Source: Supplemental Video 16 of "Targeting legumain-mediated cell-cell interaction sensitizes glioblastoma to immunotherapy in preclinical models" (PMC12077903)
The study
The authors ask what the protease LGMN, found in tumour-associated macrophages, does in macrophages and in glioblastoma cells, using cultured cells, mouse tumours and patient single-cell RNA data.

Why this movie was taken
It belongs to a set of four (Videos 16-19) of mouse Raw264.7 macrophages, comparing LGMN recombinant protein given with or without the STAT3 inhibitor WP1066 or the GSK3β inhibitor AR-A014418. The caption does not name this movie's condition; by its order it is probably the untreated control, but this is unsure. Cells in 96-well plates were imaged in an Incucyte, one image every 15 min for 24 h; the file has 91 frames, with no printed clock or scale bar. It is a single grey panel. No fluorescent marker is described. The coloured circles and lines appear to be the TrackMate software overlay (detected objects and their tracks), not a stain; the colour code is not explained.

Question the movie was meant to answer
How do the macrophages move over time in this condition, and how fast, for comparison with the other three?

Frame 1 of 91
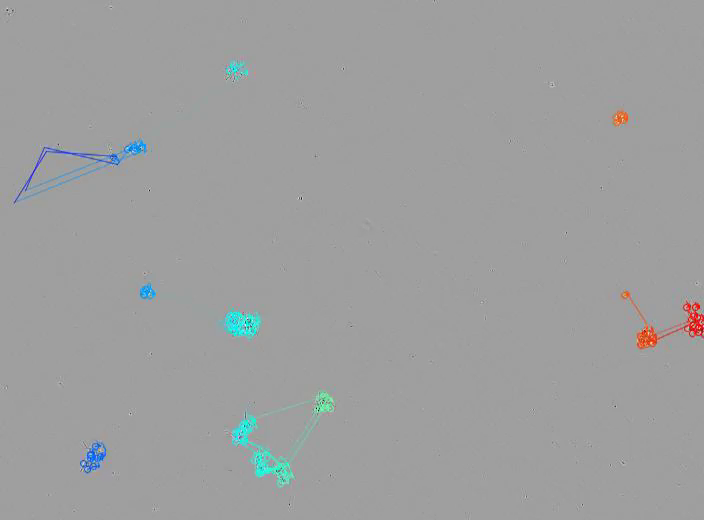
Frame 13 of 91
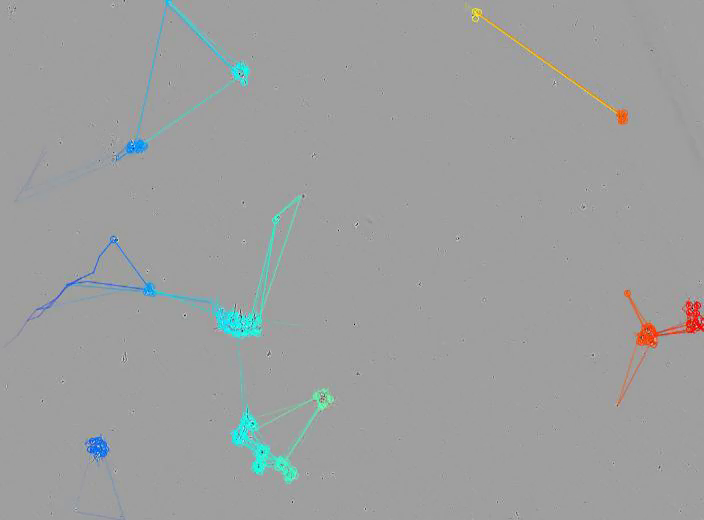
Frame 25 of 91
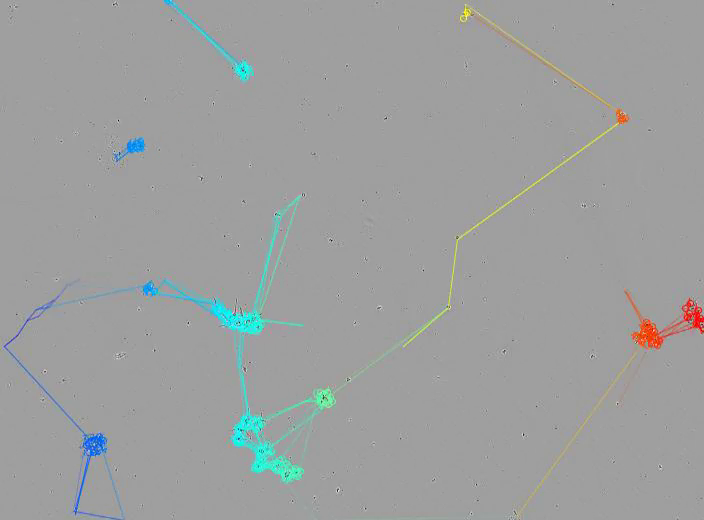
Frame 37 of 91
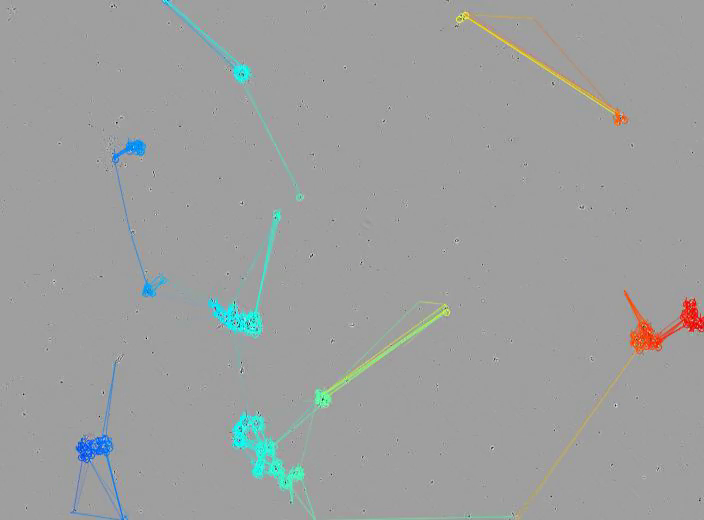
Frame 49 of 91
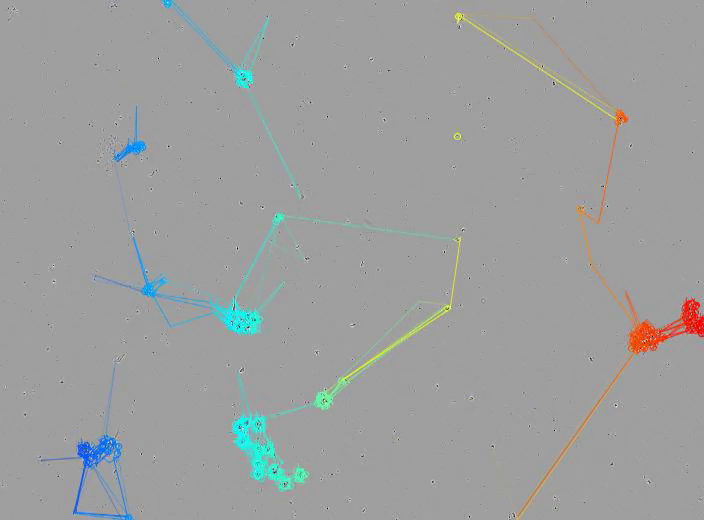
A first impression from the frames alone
Three separate objects drift the same way early on, and two of them then stop and stay put. Seen in the frames: a textured body starts between the central group and its left neighbour (frame 3), appears progressively lower and further left (frames 6, 8, 11), and is at a fixed spot from about frame 13. A small dark body takes a similar down-left path (frames 8, 11, 13) and stops by about frame 16. The object already noted in frames 13-23 heads the same way until it leaves the field. The cell groups do not share this drift. Inference: a common direction favours passive transport by medium flow followed by sticking, and weakens the reading of the third object as a crawling macrophage. Loosely attached cells settling and then adhering would be more interesting and is not excluded. Object identity between the sampled images is assumed.

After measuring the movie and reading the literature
Debris drifts one way, and some sticks
In this dish not only three but at least a dozen small loose objects drift the same way, most simply carried by slow liquid flow; two of the three come to rest and stay, and the tracking software circles and links some of this material along with the macrophages.

What was not tested comes first. No tracer or temperature record says what drives the flow, no dye says whether the objects are alive, and whether the plotted speeds are affected cannot be recomputed.

The reader saw three objects heading down and left, two of which stopped. All three are there in consecutive frames. A textured body appears in frame 2, goes right and down until frame 4, then drifts down-left to about (120,357) by frame 14. A dark body moves from (313,308) in frame 7 to (243,370) in frame 15 and stays to the end. A circled speck crosses to the left edge in frames 13-23.

The three are part of a wider stream. My first census counted 11 tracks, but checking their colour showed that two were fading overlay lines. With these masked, 10 of 10 tracks in frames 1-26 and 11 of 11 in frames 27-52 lie within 108-176 degrees. Shuffled frames gave none. In frames 66-91 one track remains, at shuffle level, although 17 of 20 synthetic drifters were found there, so the stream really fades. The field shifts only about 3 px by frame 26 and three of three measurable cell groups do not join in. Objects carried by liquid over fixed cells are the simplest reading.

Repetition is mixed. Videos 1 and 17 show it clearly, 13 of 13 tracks each in a roughly common direction. Videos 18 and 19 give two and three tracks, too few to judge, despite good detection.

Sticking is shown for two named bodies only. The textured one keeps about the same size while its long axis swings through 90 degrees, as a tethered flake would. The dark one becomes a doublet without spreading; a living cell is not excluded there. An automatic search found a new static spot at the end of only 2 of 10 and 2 of 11 tracks, without a chance control, so I claim nothing about drifters in general.

For the movie's purpose: TrackMate circles the speck in frames 14-23 and the textured body in frames 12, 42, 46 and 65. The paper computes speed per track and plots median speed in Fig. 2B; no filter for debris was found in the passages read. Non-cell motion therefore enters the overlay; its weight in the medians is unknown.

Flow-driven drift that misleads immune-cell tracking is already described (PMC4334969), as are floating cells and false links in Incucyte data (PMC10752880). This is a known kind of artefact, confirmed here, of modest use as a caution.

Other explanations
Stage or field drift: about 1%; cumulative static shift only (3,-2) px. Independent crawling: about 4%; 21 of 21 tracks in frames 1-52 point between 108 and 176 deg, though resolution cannot show or exclude a leading edge. Shared chemotaxis: about 1%; untested, but tiny specks join in. Loosely attached living cell that drifts, then adheres, for at least one of the two stopped bodies: about 8%; this is a variant of passive carriage; 0 of 2 spread visibly by frame 91, but one becomes a doublet, which a division or a second speck landing could both give. Wrong object identity: about 3%; consecutive frames show matching shapes. Overlay mistaken for particles: true for 2 of 11 tracks in my first run, removed in a check, conclusion unchanged.

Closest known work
Nearest opened: PMC4334969 (passages read): names fluid flow among causes of global drift in immune-cell tracking, warns it can overstate motility or mimic directed migration, and uses passive particles to correct it. Same: shared drift of passive particles contaminating tracks. Differs: T cells in lymph nodes by two-photon, where the drift shifts all objects; here loose objects drift over fixed cells. PMC10752880 (CellTraxx, passages read): Incucyte phase contrast; floating cells may attach and falsely raise migration in wound assays, and permissive linking adds false jumps. Same instrument and error class; a drifting debris field is not described in the passages read. PMC8024881 (opened by keyword): 96-well edge effect; no match for convection, currents or settling. Abstracts only: PMC10079262, PMC7670479, PMC11355451 (stage drift). Left as new: only this instance in this video set.

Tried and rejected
First census of 11 tracks rejected because 2 of 11 were overlay lines; replaced by a check. My earlier count of 3 of 4 repeating movies was too generous and is now 2 of 4. Whole-frame phase correlation uninformative. First tracker script crashed. Follower lost the textured body at frame 12 and one group centroid returned no pixels. All-pairs direction statistics are diluted by random pairs, used stricter masking later. The spot count rising from 40 to 379 was not separated into cells, debris and overlay, so no claim rests on it. No conversion to micrometres and no re-computation of Fig. 2B: scale and tracking settings are not given.

